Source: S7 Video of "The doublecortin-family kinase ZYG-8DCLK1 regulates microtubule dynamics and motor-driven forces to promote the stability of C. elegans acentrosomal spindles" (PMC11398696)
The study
The authors remove ZYG-8, a microtubule-associated protein, from worm oocytes, which build meiotic spindles without centrosomes, and examine the spindles by fixed and live imaging.

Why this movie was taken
The oocyte is in Meiosis II and was treated with klp-18(RNAi), which depletes the motor KLP-18/kinesin-12; oocytes without this motor form spindles with a single pole. ZYG-8 carries a degron tag, and the oocyte was dissected straight into medium with auxin, which triggers ZYG-8 degradation during filming. Green is GFP::tubulin (microtubules); magenta is mCherry::histone (chromosomes). The paper says a polar body is also involved, but no label marks it in the frames. Single panel, maximum intensity projection of a spinning disk confocal stack (15 planes, 1 µm apart). The printed clock runs from 0.0 to 15.0 min over 31 frames, about 30 s apart (the methods state 20 s). Scale bar 5 µm.

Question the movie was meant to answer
What happens to the microtubules and chromosomes of an already formed klp-18(RNAi) spindle when ZYG-8 is acutely depleted?

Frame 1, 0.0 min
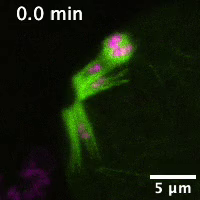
This is a worm oocyte in meiosis II. Without centrosomes, it normally has motors and crosslinkers sort microtubules made around the chromosomes into a bipolar spindle, minus ends at the poles. KLP-18 drives that outward sorting. When it is depleted, minus ends gather at a single pole and plus ends point away, with chromosomes held along the bundles. ZYG-8 belongs to a microtubule-binding family known for stabilising microtubules. Auxin now triggers its destruction in a spindle that is already built, testing whether ZYG-8 is needed to maintain its organisation rather than to assemble it.

At clock zero the microtubules are dense and bundled, but they do not form one simple aster. GFP::tubulin shows two fans joined at a narrow neck, each broad and bright near the neck and fraying into separate bundles at its far end. The neck side is therefore probably the minus-end side, though polarity is not labelled. Two-lobed chromosomes, probably paired sister chromatids, lie within the fans. A round, tubulin-rich body with several chromatin masses adjoins the upper fan; it may be the polar body, or an array seen end-on. Sparse microtubules cross the cytoplasm. Auxin was present from dissection, so some ZYG-8 may already be gone, and the split shape cannot yet be attributed to its loss.

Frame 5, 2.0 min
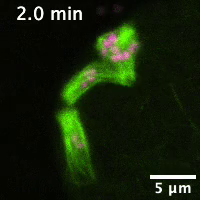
The single-pole organisation is giving way to several connected microtubule arrays. The tubulin link between the two fans thins progressively through 2.0 min without parting completely. The upper fan's free bundles draw in toward the neighbouring tubulin-rich body, until a curved bridge joins them. By 2.0 min, dense tubulin lies at both ends of that bridge, with the fan's chromosomes, now closer together, in between. This resembles a bent bipolar unit. Opposing microtubules have probably overlapped and been slid or crosslinked. Kinesin-5 (BMK-1) is a candidate, because it can sort worm oocyte microtubules outward when KLP-18 and dynein are both removed (PMC8963883). ZYG-8 appears to stiffen microtubules in the zygote (PMC13340844), so losing it may also leave these bundles easier to bend.

The round body opens into separate dense corners and its chromatin spreads into more distinct masses, so much of it was probably a spindle array seen end-on, although polar-body chromatin could overlie it. Some of this opening could be rotation in the projection. The lower fan lengthens by about 1 µm as its two arms merge, so microtubules persist while their arrangement changes. In an untreated klp-18(RNAi) oocyte from the same study, bundles stayed arranged around one pole, which makes ZYG-8 loss a plausible cause here.

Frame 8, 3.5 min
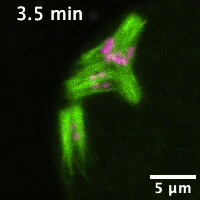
The microtubules are now building outward into a multipolar spindle, even though KLP-18, the main outward sorter, is depleted. The dense corners of the upper array extend steadily into straight arms. Its two main ends move from about 6.5 to nearly 10 µm apart in 1.5 min, and a smaller arm grows beside them. Chromosomes gather into a curved band between the arms, as they would where opposing microtubules overlap. This supports the end-on reading of the round body, though tilting into view could add to the apparent lengthening.

In the bridge to the upper fan, the bend eases and microtubules broaden into several bundles. Its chromosomes resolve into two rows, with lobes lying along the bundles, suggesting that sisters may face opposite poles.

The lower fan, with no opposing array, stays one-sided and its arms part again. Outward force therefore probably needs antiparallel overlap. BMK-1 is a candidate, and ZYG-8 may normally restrain it.

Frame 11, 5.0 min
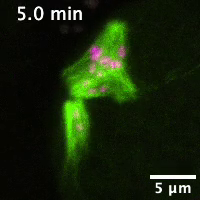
The upper array has stopped gaining length, and its poles are loosening. Its two main ends stay about 10 µm apart until 4.0 min, then come back to about 8.5 µm, while the lower arm frays into separate strands and the opposite arm broadens. Outward sliding is therefore probably no longer matched by crosslinking that holds minus ends together, a plausible consequence of losing ZYG-8, although tilt could add to the shortening.

The small side arm fuses with the bridge as microtubules fill the gap, so the arrays now share one chromosome-bearing network. The neck between the bridge and the lower fan also begins to refill with microtubules after 3.5 min, so joining starts while the arms are still long.

In the bridge's upper row, two chromatin lobes part from about 1.1 to 1.9 µm along a bundle, and the lower fan's pair opens from about 1.1 to 1.4 µm; the bridge's lower row stays near 1 µm. If the lobes are sisters, opposing bundles may be pulling them apart pair by pair, rather than in a synchronised anaphase.

The lower fan's arms merge again and its chromatin pair shifts about 1 µm toward the presumed minus-end side, so that array stays one-sided.

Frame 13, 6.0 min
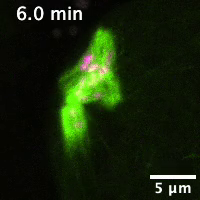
The arrays are drawing together around a shared focus. At the neck, already refilling by 5.0 min, a dense knot forms by 5.5 min and by 6.0 min joins the lower fan to the bridge. Both presumed minus-end sides meet there, so minus-end clustering, possibly by dynein, is a reasonable guess. Joining has therefore not been lost, even though bundles elsewhere had loosened.

The bridge draws its far arm about 1 µm closer to this knot, and its upper chromosomes fall in line along one tubulin-dense bundle. The upper array's long axis stays near 8 µm, so outward lengthening has not resumed. The bridge's lower pair of chromatin lobes now begins to part, from about 1.2 to 1.5 µm along the bundle, after the upper pair had already opened. Pairs are therefore loosening one after another, as uneven pulling from opposite sides could produce, without the joint movement of a normal anaphase.

The lower fan's dense part shortens by more than 1 µm, with its chromatin lobes still about 1.5 µm apart, and its far end frays again. Plus-end loss could explain this, but the fan also looks broader near the neck, so tilt is possible.

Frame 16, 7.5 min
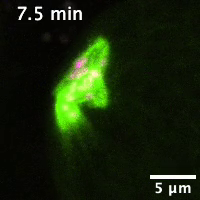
The arrays are compacting into one continuous, bent spindle. The knot between the lower fan and the bridge broadens steadily until the neck is gone and dense bundles run through the junction. The bridge's side arm is also absorbed as microtubules fill the gap beside it. The lower fan's nearer chromatin comes to within about 1 µm of the bridge's chromosomes, from about 2 µm. Crosslinking and minus-end clustering could pull the arrays together this way. However, chromosomes now flank the junction closely, so it could instead be becoming an overlap zone between opposing bundles.

The upper array's long axis shortens by roughly 1 µm, and the lower fan's dense part also shortens, leaving faint bundles splayed beyond it. Tubulin stays dense, which favours compaction over wholesale disassembly, although tilt may contribute. The top pole tapers by 6.5 min, so poles do not simply go on loosening.

Most chromosomes crowd together, and the lower fan's two lobes close from about 1.5 to 1.1 µm. The bridge's lower pair does the opposite: its inner lobe joins the crowd at the junction while the outer lobe stays isolated near the far arm, about 2 µm away. Opposite-direction movement is thus probably occurring for single pairs, but there is no coordinated anaphase.

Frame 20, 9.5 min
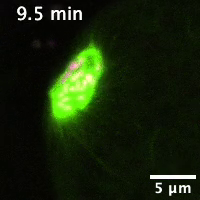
The separate arrays are zipping together into one compact, disordered spindle. The arm projecting from the upper array and the neighbouring lower fan swing together; most of the gap between them closes by 9.0 min, and only a dent remains at 9.5 min. Chromatin on either side of the gap is carried inward, from about 2.7 to 1.9 µm apart. Lateral crosslinking probably captures and shortens the gap, perhaps helped by dynein-driven clustering. The overall length falls from roughly 11 to about 9 µm while tubulin stays dense, again favouring compaction over net disassembly, though end-on rotation may contribute.

The compact mass lacks clear organisation: chromosomes remain scattered through it, and the top end becomes blunt around a tubulin-poor pocket. Thus microtubules can bundle but have not visibly sorted into two opposed poles. Coordinated anaphase remains unsupported.

The brightest chromatin clump keeps to the cortical edge with much less tubulin over it than the other chromosomes have. It could be polar-body chromatin lying against the spindle rather than a spindle chromosome; no label decides between them.

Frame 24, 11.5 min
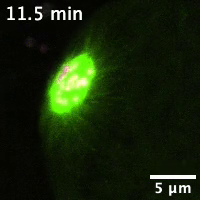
The spindle keeps contracting into a smooth, compact oval. Its long axis shortens from nearly 9 to about 7 µm, mostly before 11.0 min, without obvious widening. Microtubules fill the top pocket by 10.5 min, and the last dent disappears as the arrays finish merging. Crosslinking and dynein-driven clustering remain likely. However, normal worm meiotic spindles also shorten and gain microtubule density around anaphase onset (PMC8225387), and a klp-18(RNAi) bmk-1 oocyte filmed without auxin also drew into a compact, tubulin-dense mass. Cell-cycle progression could therefore explain much of the contraction without ZYG-8 loss.

From about 10.0 min, fine microtubules fan into the cytoplasm from the spindle's inner side and from the end that lies along the cortex, becoming clearer by 11.0 min. Plus ends are probably growing outward, so polymerisation continues. GFP::tubulin is saturated inside, hiding bundle organisation and any polymer loss.

The central chromosomes crowd into one cluster while the lower groups stay apart. Their separation does not increase, so the chromatin-poor band between them is not evidence of anaphase. The tubulin-poor chromatin keeps its place on the cortical side, consistent with the polar body.

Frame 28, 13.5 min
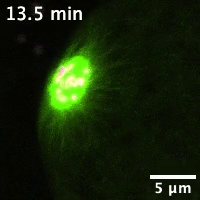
The spindle continues to contract, more slowly, while microtubules spread outward from its surface. Its long axis falls from about 7 to just over 6 µm with little change in width, so it becomes a rounder oval. Inward clustering and crosslinking probably still outweigh sliding; preanaphase shortening or tilt could contribute.

Fine microtubules extend from the inner side at 12.0 to 12.5 min, and the sprays at both ends become broader by 13.5 min, some following the cortex. Plus ends therefore probably face outward around much of the mass. Microtubule growth has not stopped, and minus ends may be gathering inside, but the saturated interior hides their arrangement. An untreated klp-18(RNAi) oocyte also sends out such sprays late in filming, so they need not result from losing ZYG-8.

The cortical chromatin becomes more overlaid with tubulin, yet its brightest spot still has less than any other chromosome group. The neighbouring spots may be spindle chromosomes being enclosed, while the bright spot remains compatible with a polar body seen through the glow of the dense spindle. The central cluster and lower groups keep nearly the same spacing, so organised segregation is still absent.

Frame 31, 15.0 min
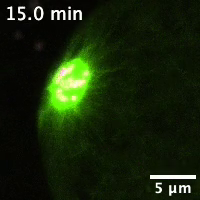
The spindle has nearly stopped contracting and settles into a compact, tubulin-dense mass. Its long axis stays close to 6 µm, so inward clustering and any outward sliding are probably near balance, or packed microtubules and chromosomes now resist further compaction. The central cluster, lower groups and isolated inner chromosome keep almost the same spacing, with no sign of organised segregation.

Microtubules remain dynamic at the surface. A thin bundle reaches into the cytoplasm from the inner side by 14.0 min and persists, while sprays at both ends split into strands along the cortex, so some microtubules can still extend, presumably with ZYG-8 reduced. One cortical chromatin spot still has less tubulin over it than the rest, leaving the polar body possible.

Over the movie, a split one-sided spindle extended into several arms, let some chromatin pairs part along its bundles, then drew together into one mass. An untreated klp-18(RNAi) oocyte in the same study kept one pole and closely paired chromosomes for 15 min, so the arms and parting pairs are the changes best linked to ZYG-8 loss. ZYG-8 therefore probably holds outward sliding in check rather than simply keeping microtubules polymerised. The late compaction is less specific, since monopolar bmk-1 spindles also compacted without auxin.

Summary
Worm oocytes build meiotic spindles without centrosomes, so motors and crosslinkers must sort and hold the microtubules. Without KLP-18, minus ends are expected to cluster at one pole. At 0.0 min, however, this spindle is already split into two joined fans plus a round tubulin-rich body, and auxin may already have removed some ZYG-8. By 2.0 min the upper fan bridges to that body. By 3.5 min the upper array has opened into straight arms almost 10 µm apart, with chromosomes between them. This suggests that outward sliding, possibly by kinesin-5 (BMK-1), has begun to organise opposing bundles. Between about 3.5 and 7.5 min the two chromatin pairs in the bridge part in turn, to about 2 µm, along their bundles. Meanwhile elongation stops, the thinned neck refills after 3.5 min, and by 7.5 min the arrays form one bent mass. This becomes a 7 µm oval by 11.5 min and settles near 6 µm by 15.0 min, with microtubules spraying outward. Crosslinking, dynein-driven clustering or cell-cycle shortening could explain the compaction. No coordinated anaphase is seen.

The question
Partly answered. During acute ZYG-8 depletion, microtubules leave the one-sided arrangement, form a transient multipolar network with locally bipolar units (0.0 to 3.5 min), then draw into a compact mass (7.5 to 15.0 min). Chromosomes gather between the arms, a few pairs part in opposite directions, and all end in several groups. An untreated klp-18(RNAi) oocyte from the same study kept one pole and closely paired chromosomes, so ZYG-8 probably helps hold back outward sorting. Another auxin-treated oocyte formed a compact mass and then segregated chromosomes in two directions; this movie ends before any such step. It cannot prove that ZYG-8 loss causes each change: ZYG-8 is not visible, and the spindle is split from the start. Tilt, saturated tubulin and the unresolved polar body, probably the tubulin-poor cortical chromatin, also limit the reading.

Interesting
1. Arms extend despite KLP-18 depletion (2.0 to 3.5 min). ZYG-8 may normally restrain BMK-1, which can sort microtubules outward when KLP-18 and dynein are removed (PMC8963883). An auxin-treated *bmk-1* mutant monopole in the same study stayed one-sided, which supports this. Moderate confidence in the extension and in BMK-1; low in how ZYG-8 restrains it, and tilt may add length. Test: mark poles, measure in 3D, and compare BMK-1 amount on the spindle with and without auxin.

2. Chromatin pairs part one after another (3.5 to 7.5 min). Opposing bundles may pull sisters apart without a shared signal, or the lobes may be carried by rearranging arrays. Moderate confidence in the parting, low in its cause. Test: label cohesin or separase and repeat in oocytes arrested in metaphase.

3. Extension reverses into compaction with surface sprays (5.5 to 15.0 min). A *bmk-1* monopole compacted without auxin and an untreated klp-18(RNAi) monopole also sent out sprays, so neither need reflect ZYG-8 loss; normal shortening around anaphase onset may contribute. High confidence in both events, low in their cause. Test: arrest oocytes in metaphase by depleting the anaphase-promoting complex, inhibit dynein acutely, and track EBP-2 comets.

